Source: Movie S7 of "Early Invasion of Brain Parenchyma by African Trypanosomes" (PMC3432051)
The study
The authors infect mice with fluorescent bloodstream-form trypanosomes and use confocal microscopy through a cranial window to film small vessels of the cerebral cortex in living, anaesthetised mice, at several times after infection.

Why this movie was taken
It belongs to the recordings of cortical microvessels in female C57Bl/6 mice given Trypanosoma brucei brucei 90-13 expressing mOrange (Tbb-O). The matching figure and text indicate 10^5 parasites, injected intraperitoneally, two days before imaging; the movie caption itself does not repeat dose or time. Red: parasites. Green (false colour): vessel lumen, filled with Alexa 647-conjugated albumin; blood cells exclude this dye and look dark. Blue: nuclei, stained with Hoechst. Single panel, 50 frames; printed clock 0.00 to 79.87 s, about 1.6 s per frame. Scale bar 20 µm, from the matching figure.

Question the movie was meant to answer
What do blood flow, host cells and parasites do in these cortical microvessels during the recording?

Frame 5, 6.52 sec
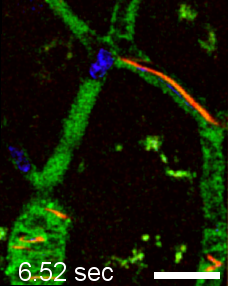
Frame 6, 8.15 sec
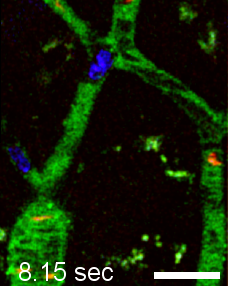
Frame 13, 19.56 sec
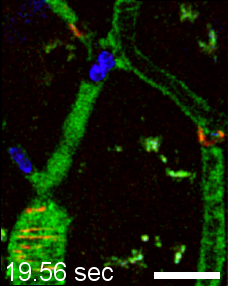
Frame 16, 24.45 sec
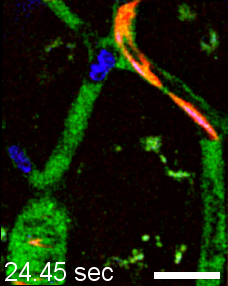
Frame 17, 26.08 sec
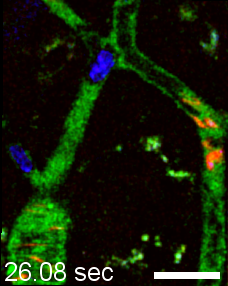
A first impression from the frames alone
A trypanosome stays in a still plasma pocket, changing shape and moving back and forth beside the block. Seen: a parasite with Hoechst-stained DNA remains for many frames, alters its shape, approaches the junction and retreats by several µm. In the through-route the parasites usually clear in one or two frames. Inference: where flow stops, the parasite's own motility governs its position, so plugged capillaries could give swimming trypanosomes long contact with endothelium, a condition that might favour attachment or crossing. Small oscillations of trapped plasma could cause part of the shift.

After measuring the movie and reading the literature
Trypanosome lingers and reverses in a blocked capillary
In a brain capillary blocked by a white blood cell, one trypanosome (one event) stayed for at least 11 seconds, moved towards the block and was then seen further back, while parasites in the neighbouring flowing capillary were gone within a few seconds; the source paper already shows this kind of swimming in another movie.

What could not be tested comes first. The blocked pocket in S7 contains no inert tracer, frames are 1.6 s apart and the wall is unlabelled. The movie therefore cannot separate swimming from small plasma shifts, prove identity across the largest jump, or score attachment.

What is seen is one event. In the branch beside the block, a trypanosome is clear in frames 8-15 (11.4 s; 14.7 s if the object at frame 6 is the same) and is gone by frame 16. Its outline changes and it carries a DNA spot through frame 14. Its front advances from about 12 to 16.7 µm, reaching the plug region at frame 14, and is at 7.3 µm in frame 15. That is one advance and one retreat. A second red event in this branch lasted a single frame (frame 26). In the flowing diagonal and feeder, all 21 runs lasted one to three frames with overlap of 0.15 or less, against 0.42 in the pocket. Drift is negligible. The observation stands.

Swimming is the best explanation, with less confidence for the retreat. Movie S3 supplies the control that S7 lacks: dark arrested cells moved a median 0.16 µm per frame while the parasite moved 1.7 µm, uncorrelated, and it ranged over 29 µm with many reversals. But no S3 step (0 of 48) was as large as the S7 retreat. Frame 14 also shows two lobes and frame 15 no DNA spot, so a second parasite is possible. Nor was the pocket fully still: a dark body appears behind the parasite in frame 12 and the plasma column then stays about 2.8 µm shorter. I put 80% on self-driven residence and 60% on a self-driven retreat.

Repetition is 1 of 4 opened movies. I withdraw S6: overlap in its impaired capillary hardly falls with lag, so it mostly reflects crowding. S9 is also close to chance.

The finding is not new. The source paper states that interrupted flow lets a trypanosome swim back and forth in a capillary and draws it in Fig. 3. The S7 individual is unmentioned, and the Fig. 6 frames miss its visit. Zebrafish work reports reversals when flow stops, and in vitro work shows beat reversal under confinement.

The proposed consequence, attachment or crossing in plugged capillaries, is untested here and has evidence against it: none of the paper's 44 extravascular parasites was associated with capillaries, and fish trypanosomes did not adhere in capillaries without flow.

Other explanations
1. Small plasma movement causes part of the shift, especially the retreat (about 25% as main cause of the retreat). For: the dark body in frames 12-13, the plasma tip shorter by about 2.8 µm, and a jump larger than any S3 step. Against: the dye boundary and parasite move oppositely at frame 13; it does not reshape the body. In S3 the arrested cells barely moved, but that is another mouse and vessel. 
2. Two parasites, with frame 15 a different one (about 20%). For: two lobes in frame 14, small extra spots in frames 9 and 13, no Hoechst in frame 15, the large jump. Against: the lobes are faintly joined and their 9 µm extent fits one body. It would remove the retreat but not the stay in frames 8-14. 
3. Drift or focus alone (under 5% for the displacement; a real contributor to apparent shape and length). Drift is 0.7 px or less. 
4. Plugged capillaries favour attachment or crossing (about 3%). Against: the source paper classified 44 extravascular parasites and found none associated with capillaries (66% with PCVs); nothing crosses in S7; in fish no adherence in small capillaries even without flow. For: only that the stay is longer.

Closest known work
Nearest: PMC3432051 (source, opened): same strain, tissue and cause, one parasite swimming back and forth where a leukocyte stopped flow (Fig. 3, Movie S3); differs in dose (10^6) and in a longer, clearer event. What S7 leaves as new is only a second, shorter example (1 event) beside a marked plug. 
PMC6759355 (opened, passages): T. carassii in zebrafish; with blood flow temporarily interrupted parasites swam directionally, repeatedly inverted direction or tumbled, and turned by a whip-like motion in capillaries without flow. Other species and host; no adherence in small capillaries. 
PMC3499580 (opened, passages): T. brucei in vitro; flagellar beat reversal and backward swimming under confinement; speeds up to tens of µm/s. Pillars and collagen, not vessels. 
PMC10745224 (not opened, abstract opening): T. brucei confined in microfluidic traps. 
PMC11865532 (not opened, abstract opening): T. congolense sequestration in engineered microvessels; another species. 
Seven searches returned no test of whether plugged capillaries favour T. brucei crossing.

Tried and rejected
S6 as a repeat, withdrawn: capillary overlap is 0.50 at lag 1 but still 0.42-0.45 at lags 2-20, so most of it is crowding; the 0.50 versus 0.12 contrast does not show that individuals linger. S9 small branch: the first measurement was contaminated by the printed clock, and the lower-right box by the scale bar; with white overlays masked, overlap is 0.42 against 0.36 shuffled, and 0.27 against 0.27 in the lower-right branch, so no lingering is shown. S7: the lower-left vessel is too crowded; the first through-route mask missed the vessel (mean green 1.7) and was redone; dye variation gave inconsistent pocket values (0.19 and 0.40) and was not used. The rank test for the plasma-tip shift (p = 3e-7) treats autocorrelated frames as independent, so only its size is used. S3 track in a check included clutter, redone in a check. Drift and repeated frames: none.

